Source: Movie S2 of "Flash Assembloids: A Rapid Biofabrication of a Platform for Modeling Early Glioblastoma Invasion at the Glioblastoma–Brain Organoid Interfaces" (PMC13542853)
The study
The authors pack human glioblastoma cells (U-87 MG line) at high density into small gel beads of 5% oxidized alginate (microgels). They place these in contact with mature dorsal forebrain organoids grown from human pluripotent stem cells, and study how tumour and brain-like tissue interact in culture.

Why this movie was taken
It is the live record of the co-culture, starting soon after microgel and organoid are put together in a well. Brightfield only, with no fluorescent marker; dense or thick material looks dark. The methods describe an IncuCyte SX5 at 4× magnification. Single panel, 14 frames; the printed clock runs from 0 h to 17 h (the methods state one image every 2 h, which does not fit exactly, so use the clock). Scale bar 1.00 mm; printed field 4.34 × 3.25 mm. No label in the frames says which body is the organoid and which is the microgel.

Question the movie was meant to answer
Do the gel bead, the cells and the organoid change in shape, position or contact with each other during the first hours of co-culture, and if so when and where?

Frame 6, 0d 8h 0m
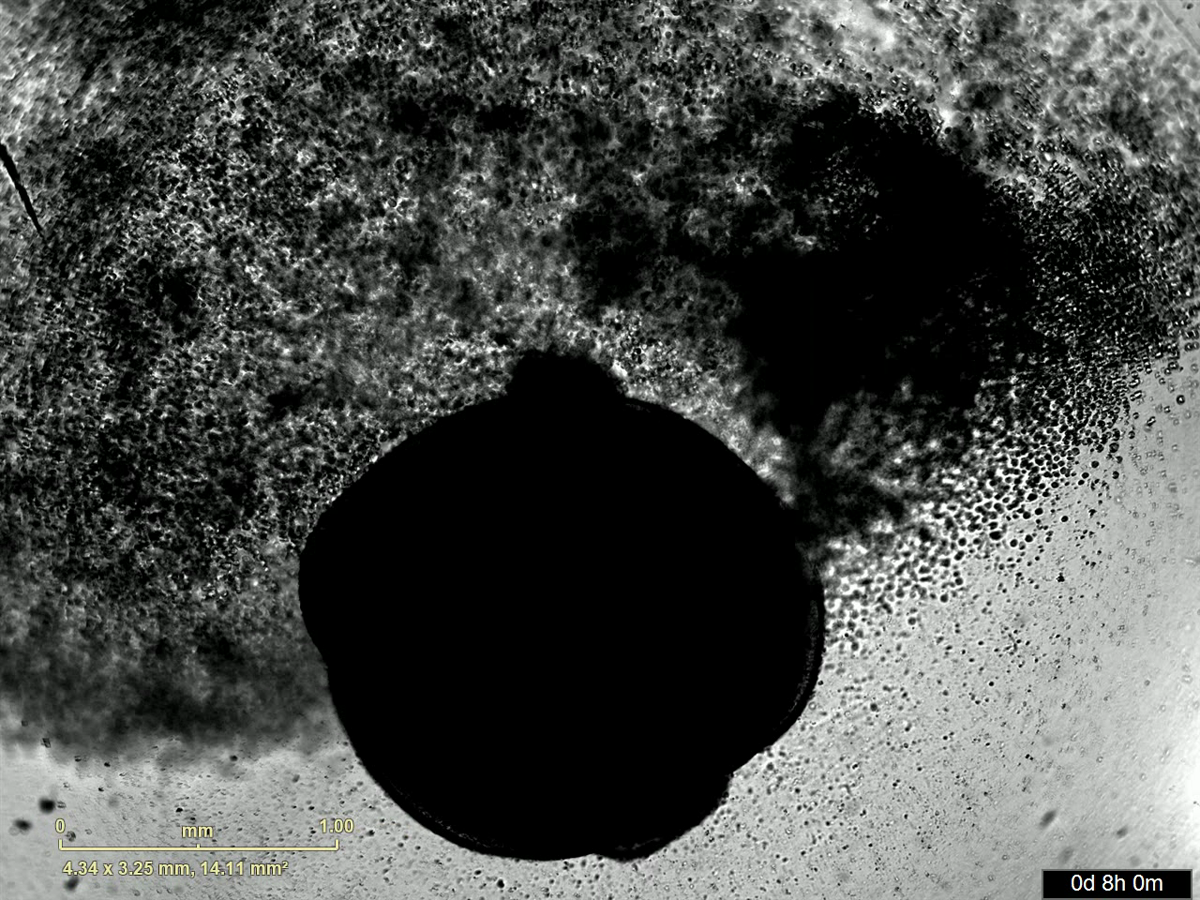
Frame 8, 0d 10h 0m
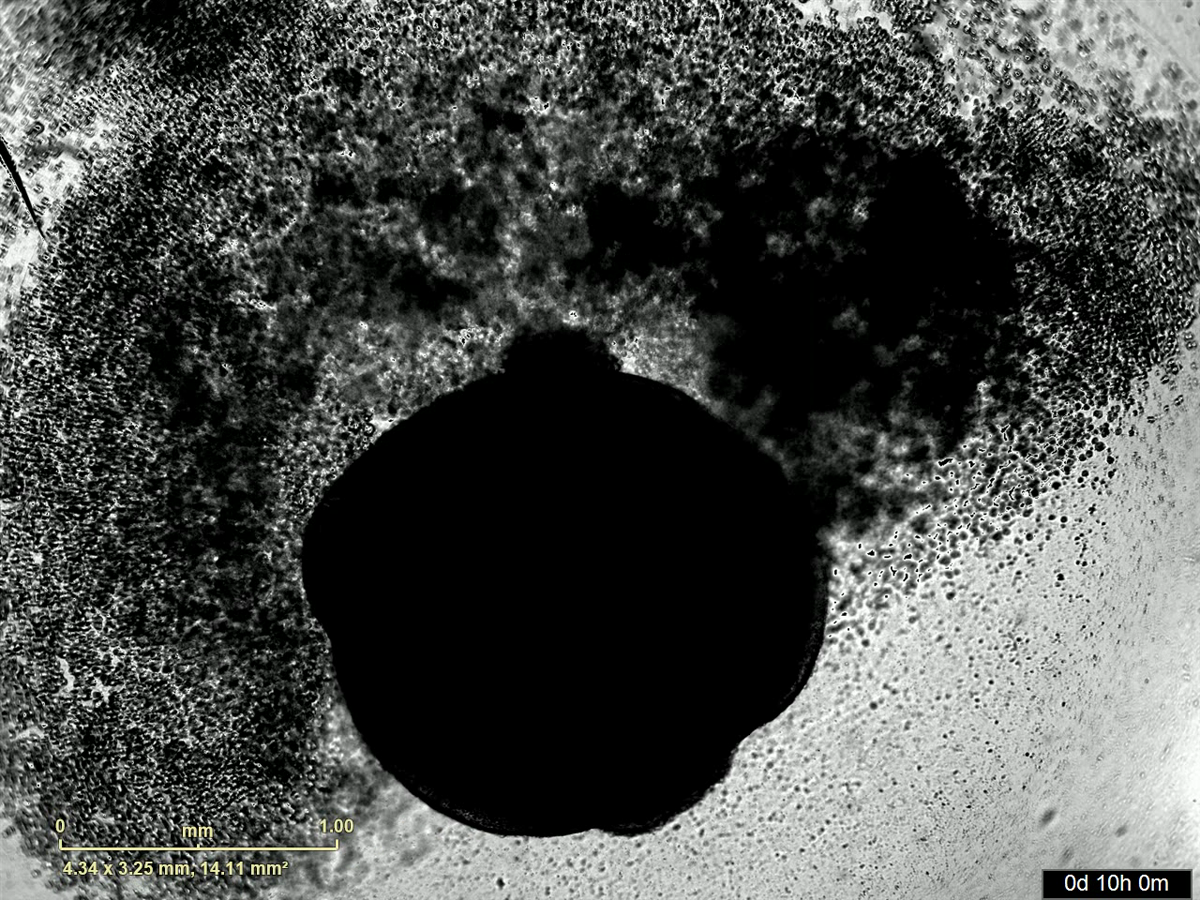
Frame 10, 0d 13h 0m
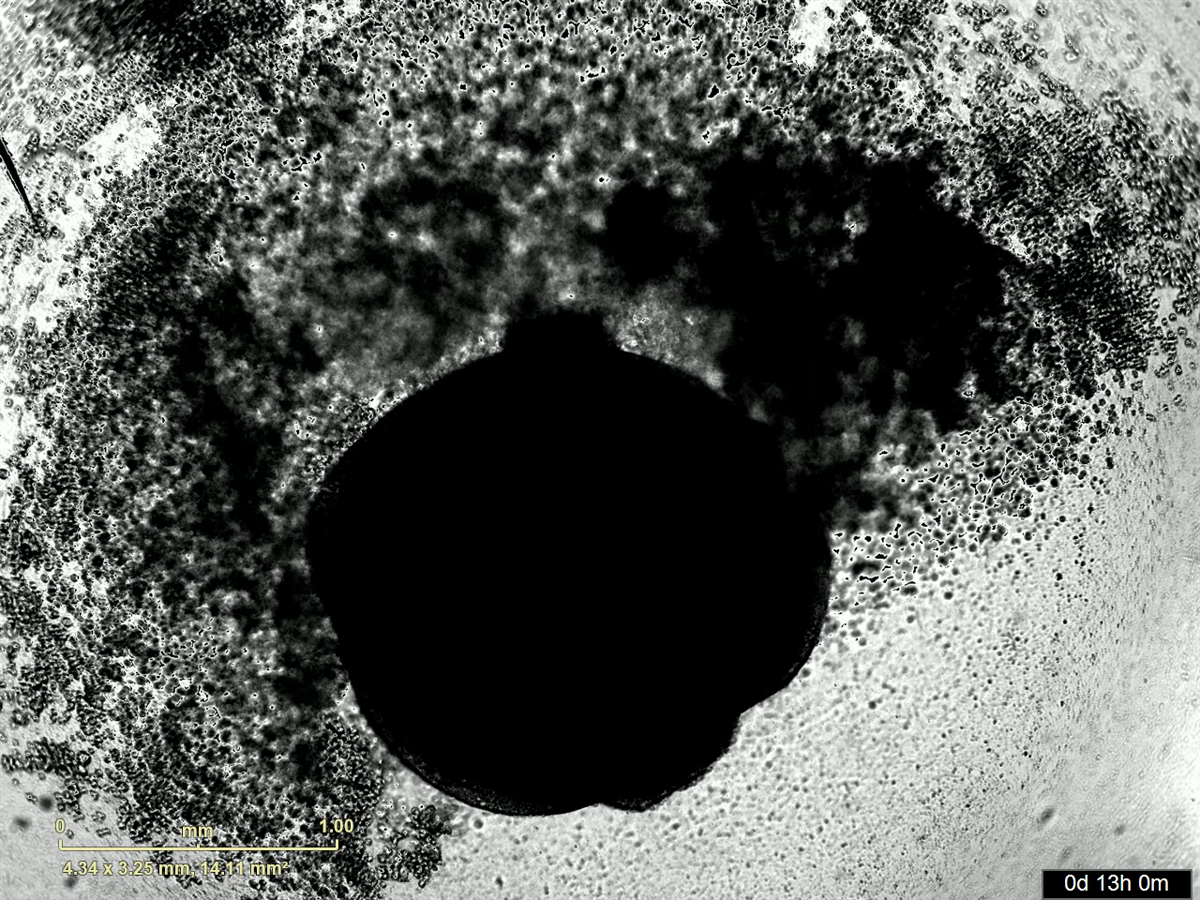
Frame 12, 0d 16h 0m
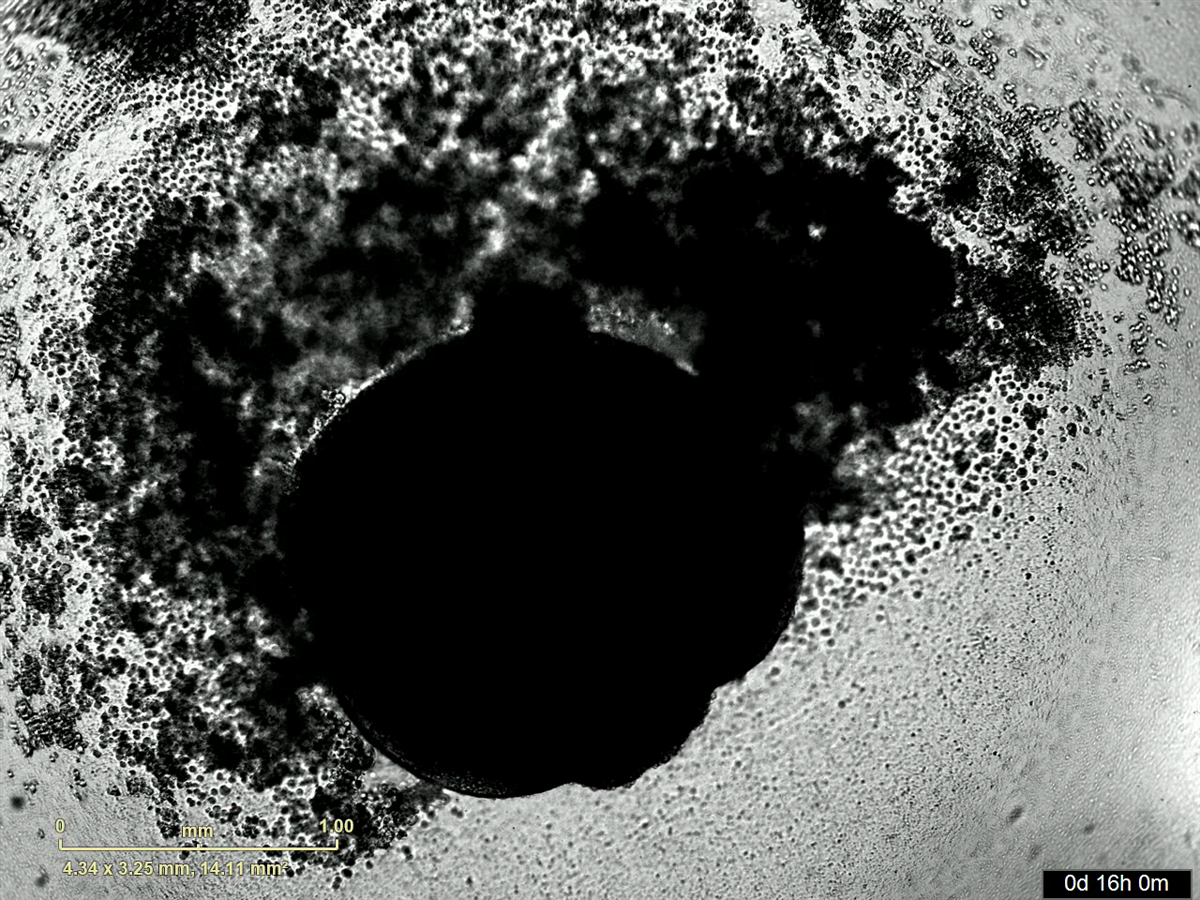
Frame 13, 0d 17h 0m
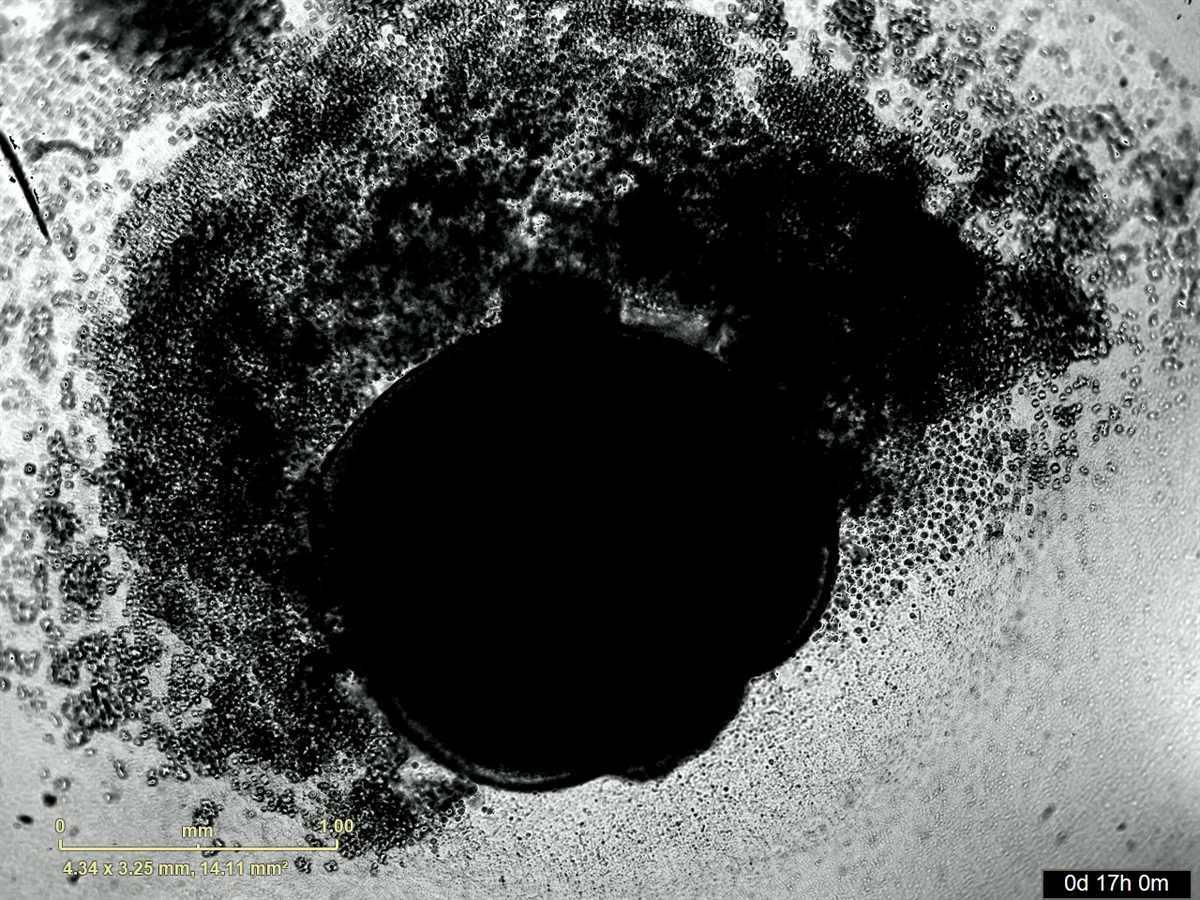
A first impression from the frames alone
The spilled sheet reverses: holes open, the margin retreats and material condenses, resembling dewetting of a cohesive cell film. Seen: small gaps at 10 h are wide by 12-13 h, the margin beside the fixed mark retreats, clusters are left behind across a clear gap, and patches near the knob merge by 16 h. Inference: freed cells begin to adhere to each other more strongly than to the floor, so the sheet opens holes and retracts like an active tissue film. The lag of about 2-4 h between spilling and gathering would fit cells needing time to build contacts. The companion movie suggests that the organoid is not required. Settling, focus drift and flow of residual gel are alternatives.

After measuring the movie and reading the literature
Freed tumour cells gather back into clumps
In two of two filmed wells, one with and one without a brain organoid, loose tumour cells from a dissolving gel bead opened gaps and drew back into denser clumps within hours, which is the self-aggregation the authors already describe and is expected in a low-attachment well.

Missing first: no fixed-cell, cell-free, inhibitor or flat-well control exists, so what pulls the cells together cannot be tested here.

What is seen is clear. When the alginate bead collapses, tumour cells pour over the floor beside the organoid, and then the spill goes backwards. With frames aligned on floor debris, open floor grows in 3 of 3 regions of the sheet. Beside the fixed mark it rises from 0.004 mm2 at 8 h to 0.26 at 13 h; the lower left is first covered and then uncovered. The rise from 9 to 14 h holds in 9 of 9 analysis settings, while a bare control region stays flat at the two lower thresholds. Against a neat retreat, the measured edge position wobbles and even reverses in places, the 16 h frame is a stage jump, and focus changes at 16-17 h. The proposed 2-4 h lag is not firm, and merging near the knob cannot be judged.

The companion movie, with no organoid, repeats it: bare floor rises from 1.3 to 5.8 mm2, and the outer edge moves inward in 10 of 12 sectors. Gaps also open inside that layer, peak at 10-12 h, and then shrink and partly fill with single cells. So the behaviour is present in 2 of 2 wells, one per condition, and does not need the organoid.

The likeliest explanation is routine self-aggregation. The plate is ultra-low attachment and U-bottomed: cells hold each other better than the floor because the floor was made that way, and the slope probably helps. Central gaps argue against sliding alone; tracking stray clusters did not settle it, since the trackable set included fixed specks. 'Dewetting' is a fair picture, but the layer is ragged and several cells thick, and hourly frames give no growth law. Leftover gel is not excluded.

The source paper already states that released cells aggregate spontaneously, probably through cell-cell adhesion, motility and integrin-based contractility, and cites both movies. It does not describe gaps or retreat; its figure panels were not available to view. The nearest outside paper opened is a 16 h brightfield study of spheroid formation that notes early holes; aggregation on flat non-adhesive wells is also known. What is left as new is only the timing of gaps in two wells.

Two side points. The organoid drifts about 0.2 mm during condensation, by pull or gravity. And the Fig. S2 legend says tumour cells alone disperse, while the one well in Movie S1 shrinks; its time window is unstated, so this is a question only.

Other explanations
1. Gravity: cells and clumps slide down the curved well wall. For: U-bottom plate; retreat is inward in 10 of 12 S1 sectors; the organoid drifts toward the middle of the field. Against: central gaps open in S1. The object-tracking test does not decide it. Sole cause 0.12; contributor about 0.6.
2. Settling: a haze of suspended cells clears and reveals floor. For: the first upper-left clearing at 8-10 h looks like this, with blurred cells coming into focus. Against: the S1 layer is already sharp at 4 h and opens later. Sole cause 0.05; part of the early S2 signal.
3. Focus, brightness or stage shift. For: real at 16 and 17 h. Against: the S2 trend holds from 9 to 14 h in 9 of 9 settings with a flat control box at the two lower thresholds. Sole cause 0.02.
4. Recoil or flow of leftover gel, which is invisible here. For: no control excludes it. Against: S1 retreat continues for about 16 h without dying away early. 0.06.
5. Attraction by the organoid. Not required, since S1 has none; may modify the process in S2.

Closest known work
PMC13542853 (source, text opened): same wells, same process and nearly the same proposed mechanism; does not describe gaps, edge retreat or their timing.
Nearest outside paper, PMC6023212 (passages opened): 4x brightfield time-lapse over 16 h of more than 700 forming spheroids; explains gathering on non-adhesive surfaces by Steinberg's differential adhesion, and notes holes lacking cells at the initial stage. Differs: microwells, no gel spill, holes treated as a segmentation nuisance.
PMC7787963 (passages opened): fibroblasts aggregate within 6 h on FLAT agar-coated wells, so a slope is not required; PKN2 loss slows motility and blocks it. Different cell.
PMC11688379 (passages opened): U87 among ten lines forming spheroids, volumes from 24 h. Same line; no early phase.
PMC13248798 (passages opened): cells and gel particles gather by adhesion, migration and contractility. Different gel.
PMC11908352, PMC12442610 (abstract openings only): active wetting of epithelial and breast tumour tissue.
Left as new: only the description of gap and margin timing in two wells.

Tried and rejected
- Texture-based bare-floor mask: worked in S1; in S2 it missed speckled bright floor and followed lower-right debris. Replaced by registered opening boxes.
- Patch-matching flow with an affine fit: mostly negative divergence, but few good vectors in dense areas, scattered sink points, contaminated by stage jumps. Not used.
- S2 edge lines: not monotonic; no edge speed is claimed.
- S1 edge lines: 1 of 3 clear, 1 late, 1 never crossed. Replaced by 12 sectors.
- Earlier reading that S1 central gaps close: narrowed after inspection; they shrink and partly fill with single cells.
- Tracking of detached objects in S1: 6 of 6 still in 1 h, but includes floor specks; not used against gravity.
- Organoid centroid was contaminated by the merging dark mass; replaced by outline templates.
- Template tracking of the dark well mark failed in several frames.

